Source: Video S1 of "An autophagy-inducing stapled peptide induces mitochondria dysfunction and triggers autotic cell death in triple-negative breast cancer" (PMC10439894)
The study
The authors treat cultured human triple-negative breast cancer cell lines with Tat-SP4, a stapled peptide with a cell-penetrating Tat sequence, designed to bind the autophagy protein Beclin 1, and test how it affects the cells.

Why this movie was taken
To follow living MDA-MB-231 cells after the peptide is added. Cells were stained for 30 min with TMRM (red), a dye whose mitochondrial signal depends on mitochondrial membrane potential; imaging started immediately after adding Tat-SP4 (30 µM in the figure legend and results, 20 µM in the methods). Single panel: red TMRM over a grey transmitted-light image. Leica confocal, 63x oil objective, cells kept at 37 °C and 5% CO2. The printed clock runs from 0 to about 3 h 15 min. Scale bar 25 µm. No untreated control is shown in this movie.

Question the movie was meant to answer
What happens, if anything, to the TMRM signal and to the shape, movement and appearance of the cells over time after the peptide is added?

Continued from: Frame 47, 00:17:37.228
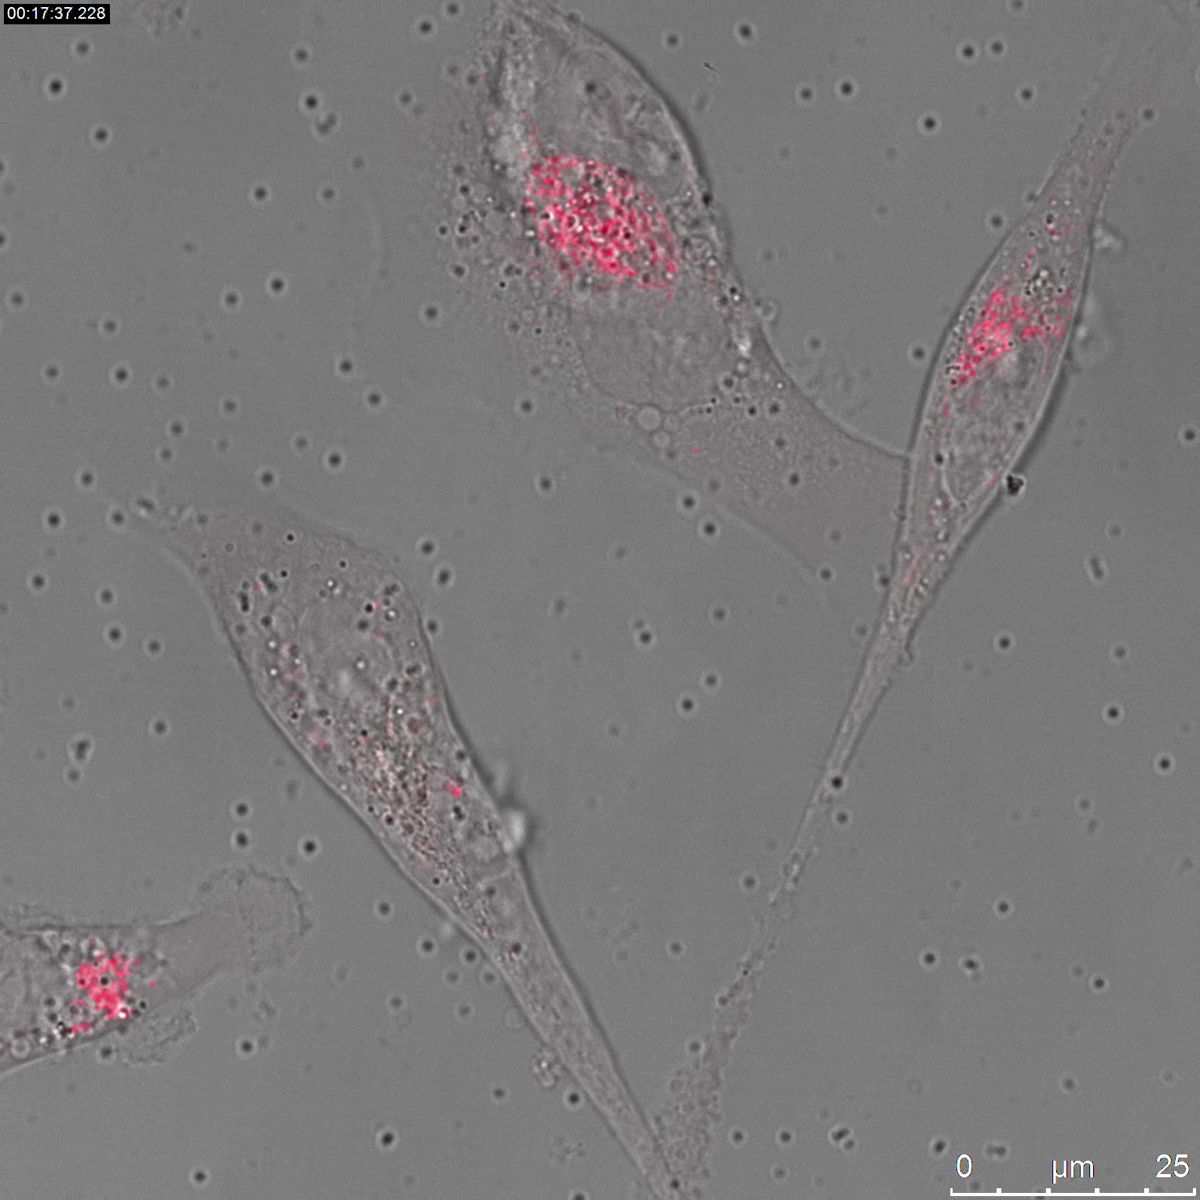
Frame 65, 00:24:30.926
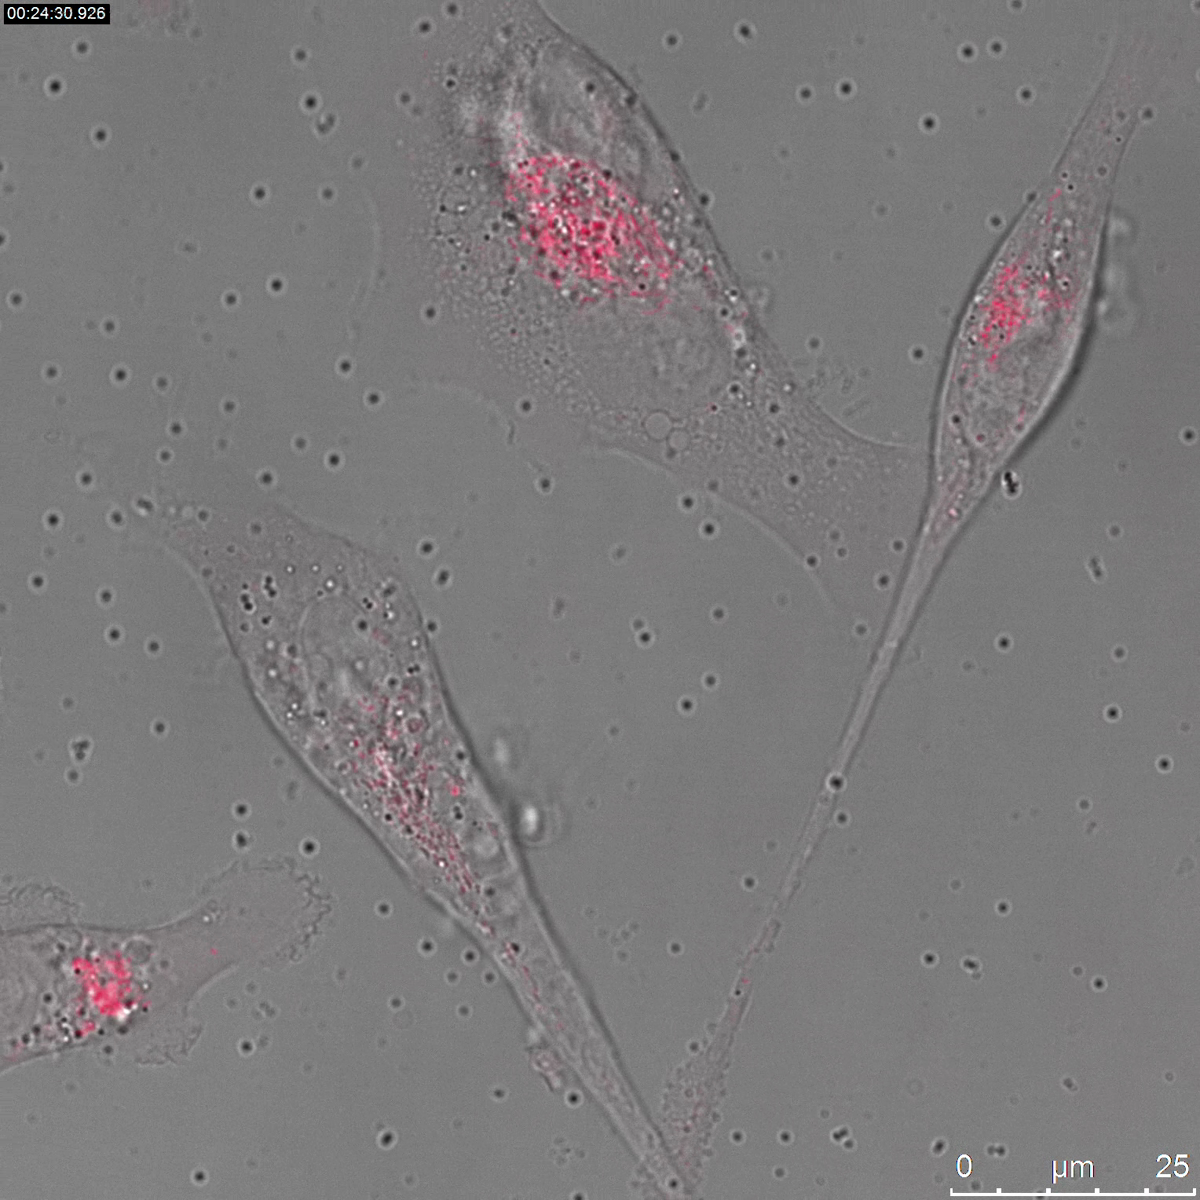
The far spindle regains a little of its TMRM signal. Its signal bottoms out at about a tenth of the starting strength near 20.7 minutes, then climbs to about a quarter as short threads reappear beside the nucleus and toward the tail. Some of its mitochondria are probably repolarising and taking the dye back up, which argues against irreversible permeability transition in those. Focus drift may contribute, and most of the earlier loss is not recovered. The other cells stay polarised, though the adjacent spindle's cluster has shrunk and dimmed to a little under half of its starting strength.

That spindle is contracting while still anchored at its far tail. Its lower body draws in by about 3 µm and the upper tail becomes a taut, thinner cord, as actomyosin tension would do. The broad cell's lamella follows the moving edge, so the two probably adhere or overlap. Its vesicles look more numerous, partly through focus; its lamellar vacuole persists at about 3 µm, and another clear vacuole of similar size is visible on the far side of its mitochondrial cluster.

The edge cell's fan advances another 2–3 µm, and a ruffled sheet appears along its upper side, so actin-driven protrusion continues. None of the spread cells rounds up.

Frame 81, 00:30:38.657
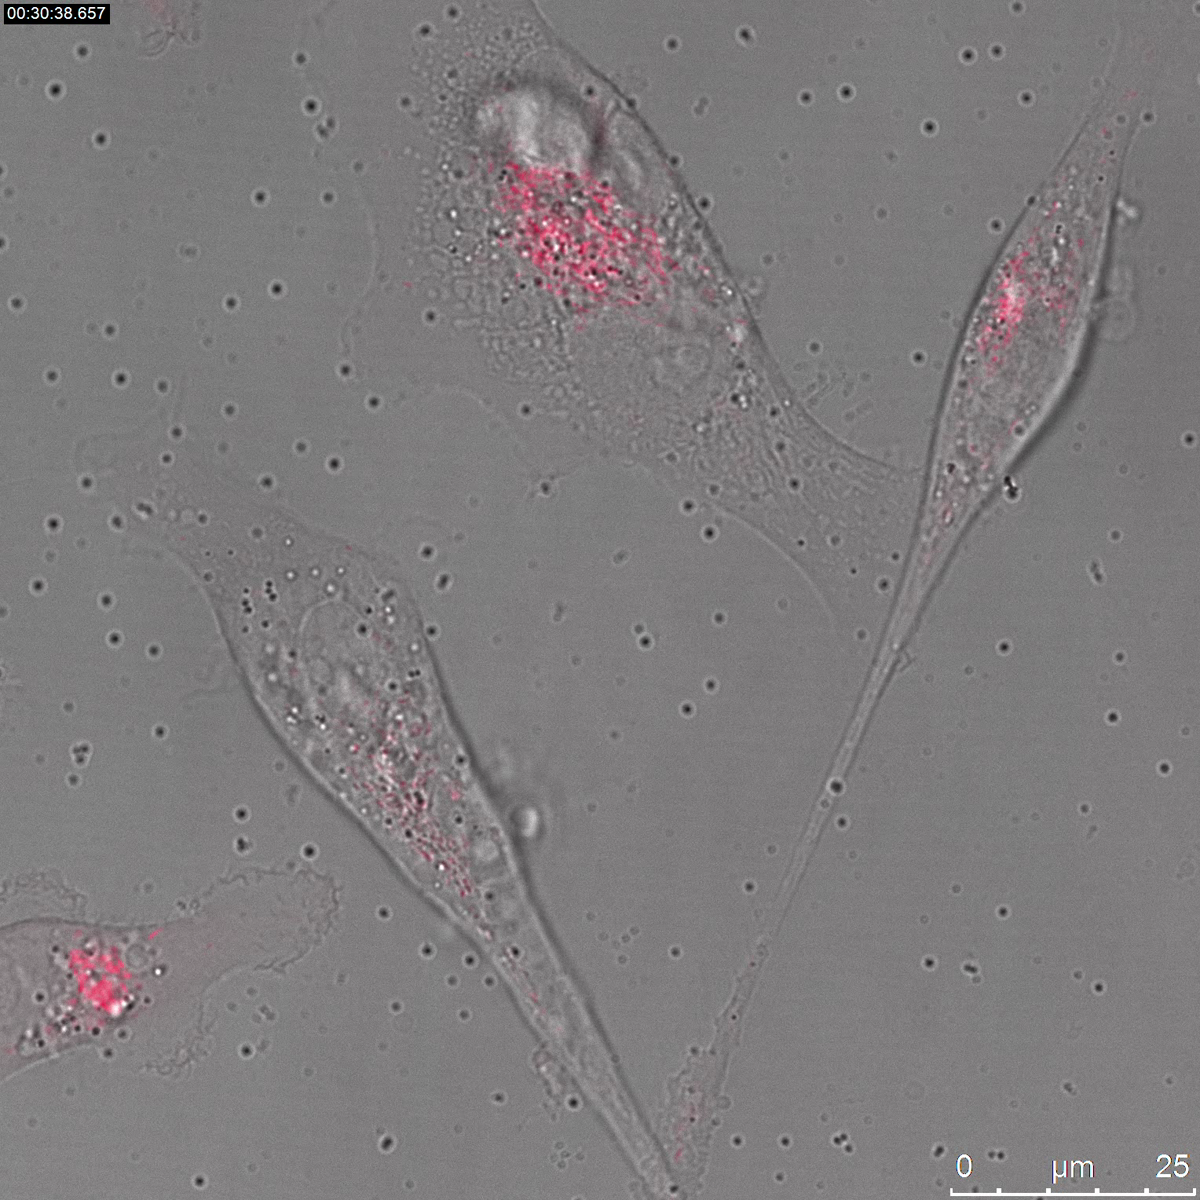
All four cells still hold some mitochondrial potential half an hour in, but very unequally. Relative to the start, TMRM is near 60% in the broad cell, about a third in the adjacent spindle and under a fifth in the far spindle, which has slipped a little from its partial recovery; the edge cell is still close to its own maximum. Such cell-to-cell differences are hard to explain by uniform bleaching alone. In the adjacent spindle, spots are visible again in the distal tail, so the loss there that I noted at 17.6 minutes was not lasting and may have been focus.

The broad cell changes shape most. Beside its mitochondrial cluster, a smooth, refractile dome has rounded up over several minutes and now ends at a dark crease. Contraction thickening this region, or a bulge on the upper surface, could produce it, but the nucleus or an overlapping cell cannot be excluded. Its lamella looks more granular and streaked, perhaps from aligned cytoskeleton or organelles near the glass. The upper edge of its bridge to the spindle has drawn in by about 2 µm, consistent with continued tension. Its lamellar vacuole is no longer visible, but refocusing toward the glass could hide it.

The edge cell's fan advances only about 1 µm, so protrusion continues but more slowly.

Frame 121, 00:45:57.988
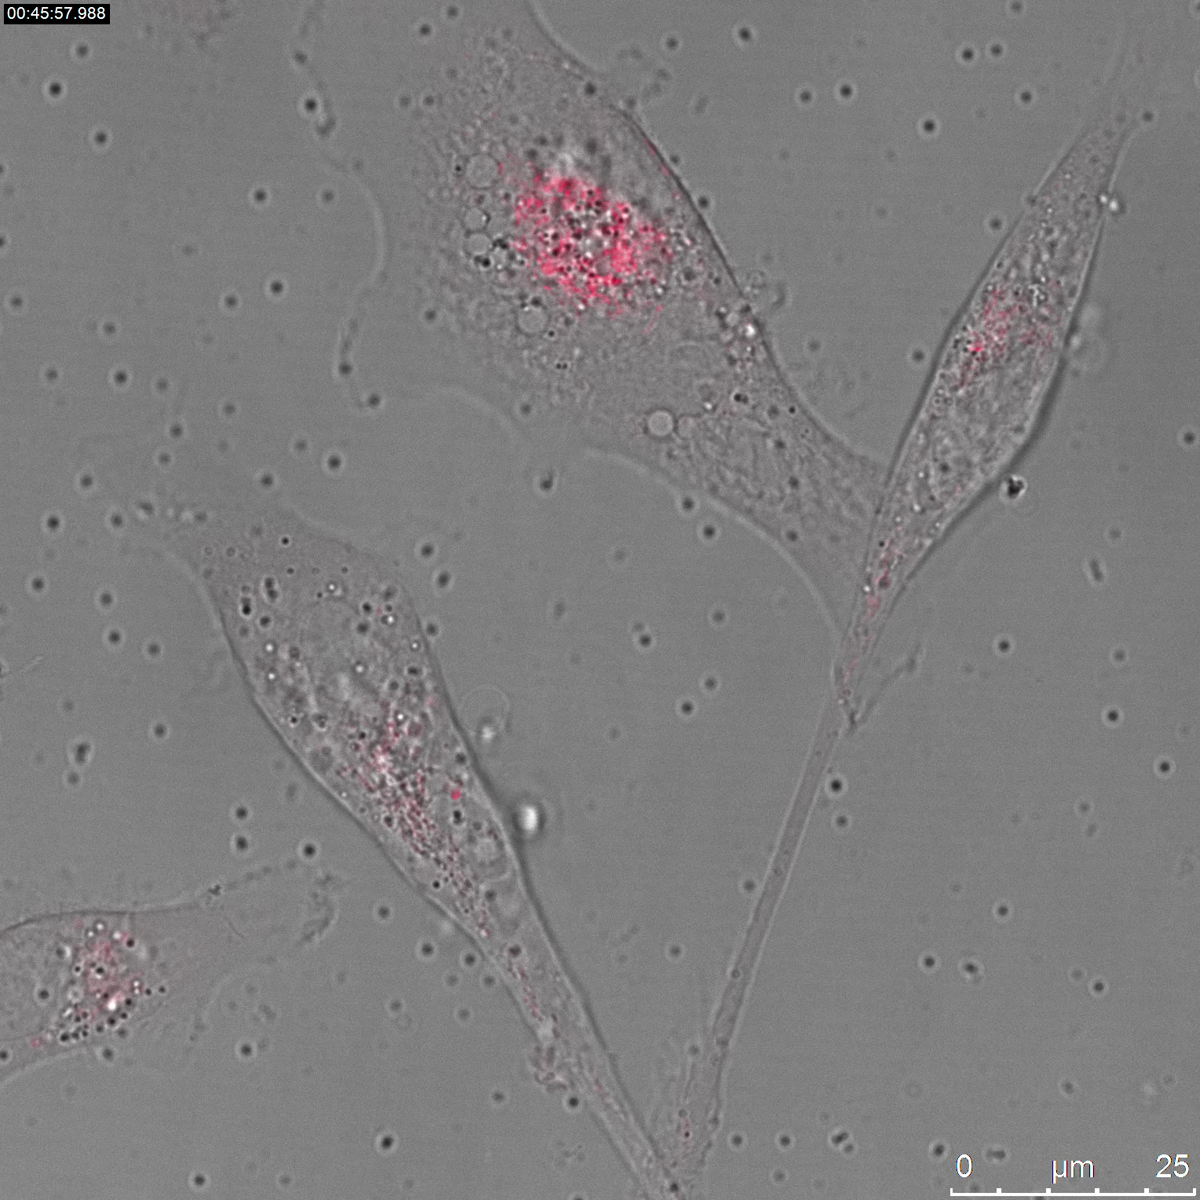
The edge cell and the adjacent spindle now lose most of their TMRM while the broad cell stays polarised and its large vacuoles become plain. The edge cell's signal falls steadily from about 32 minutes to roughly a quarter of its maximum, and its fan and ruffled sheet withdraw. The adjacent spindle's perinuclear signal drops within about five minutes, from some 45% of its starting strength at 35 minutes to under 20% by 40. The broad cell holds about 60–70% throughout, arguing against uniform bleaching, so depolarisation is plausible in both, though focus contributes. The far spindle stays dim.

The adjacent spindle is still active: it shifts some 4 µm toward the broad cell as their bridge shortens, polarised mitochondria enter its upper tail before dimming there after about 38 minutes, and a small ruffling spur grows from that tail.

In the broad cell, the lamellar vacuole reappears by about 33 minutes and keeps its size, while several 2–3.5 µm ones become visible around the TMRM cluster, mainly after about 34. Swollen endosomes, lysosomes or macropinosomes are likely; altered Beclin 1–VPS34 trafficking could produce them, as could peptide uptake, which in lung cancer cells depends on macropinocytosis (PMC12736451). The refractile dome subsides between about 35 and 41 minutes, favouring a transient bulge over a nucleus.

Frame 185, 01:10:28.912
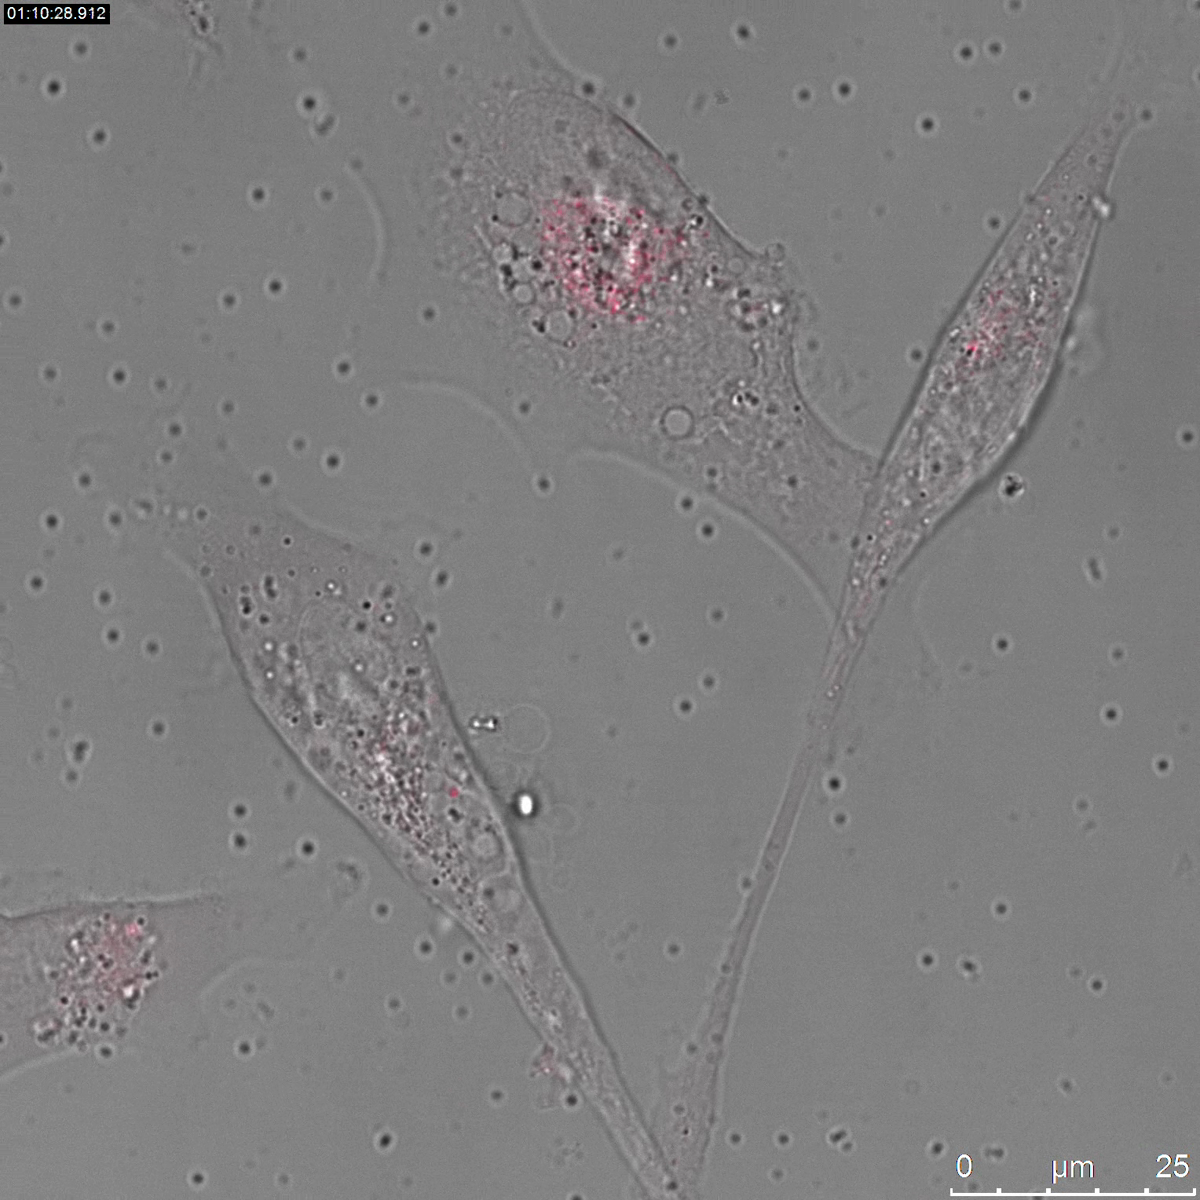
The broad cell, the last with strong TMRM, now loses potential too, while all four cells stay attached. Its signal peaks near 50 minutes at about three-quarters of its starting strength, then falls to under a third by 70, mainly after about 54, leaving a patchier ring around its vesicles. The far spindle drops to a few spots although its granules remain visible, so its recovery was temporary. The adjacent spindle and the edge cell, already dim, change much less. Cumulative bleaching may contribute, but the cells have faded at different times, so a cell-specific fall is plausible.

The broad cell's vacuoles persist, and the lamellar one stays near 3.2 µm, so it is not swelling. A smaller neighbour disappears after about 55 minutes; fusion could explain this, though no merger or growth is seen. Its free margin bows inward near gathering vesicles, probably as adhesions release under tension.

Protrusion is uneven: the edge cell's fan withdraws, while the adjacent spindle's side spur shrinks near 60 minutes, ruffles again by about 67, then largely disappears beside a thin, curved sheet. Actin assembly therefore continues there after most TMRM has gone. Faint round outlines beside the far spindle, present since about 46 minutes, could be thin, fluid-filled blebs, but their connection to the cell is unclear.

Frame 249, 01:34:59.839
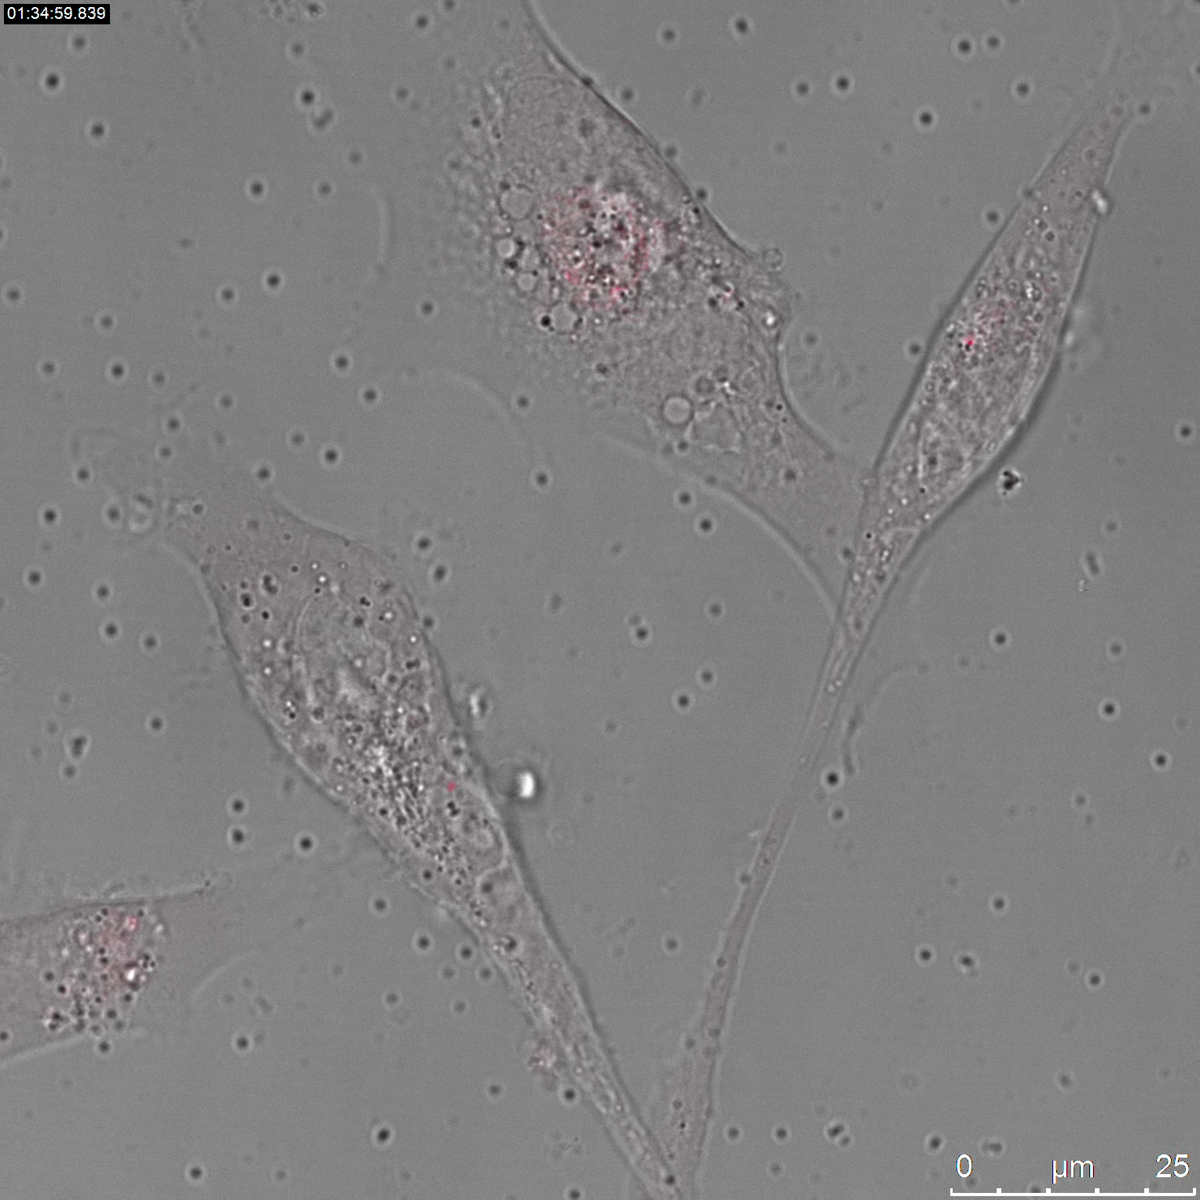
The cells are in a slow decline rather than a collapse: mitochondrial potential ebbs, vacuoles persist and all four stay attached. TMRM in the broad cell's perinuclear cluster fades gradually, from about a third to a fifth of its starting strength, and the far spindle is down to little more than one clear spot. The adjacent spindle keeps a bright spot in a weak cluster, and the edge cell dims slightly. Because the fading is now shared and gradual, cumulative bleaching or dye loss explains more of it than I allowed at 70 minutes, though continued depolarisation remains plausible.

The broad cell's vacuoles neither burst nor clearly enlarge. Its lamellar one stays near 3.3 µm, but an irregular clear outline of about 4–5 µm emerges beside it, mainly after about 87 minutes; this could be a slack, fluid-filled compartment or a membrane fold. Its concave margin draws in by roughly 1 µm, consistent with residual tension.

The largest round outline beside the far spindle fades, but a smaller one remains faintly visible, and the focus has shifted, so they may be thin blebs passing in and out of focus. No plasma-membrane rupture is visible.

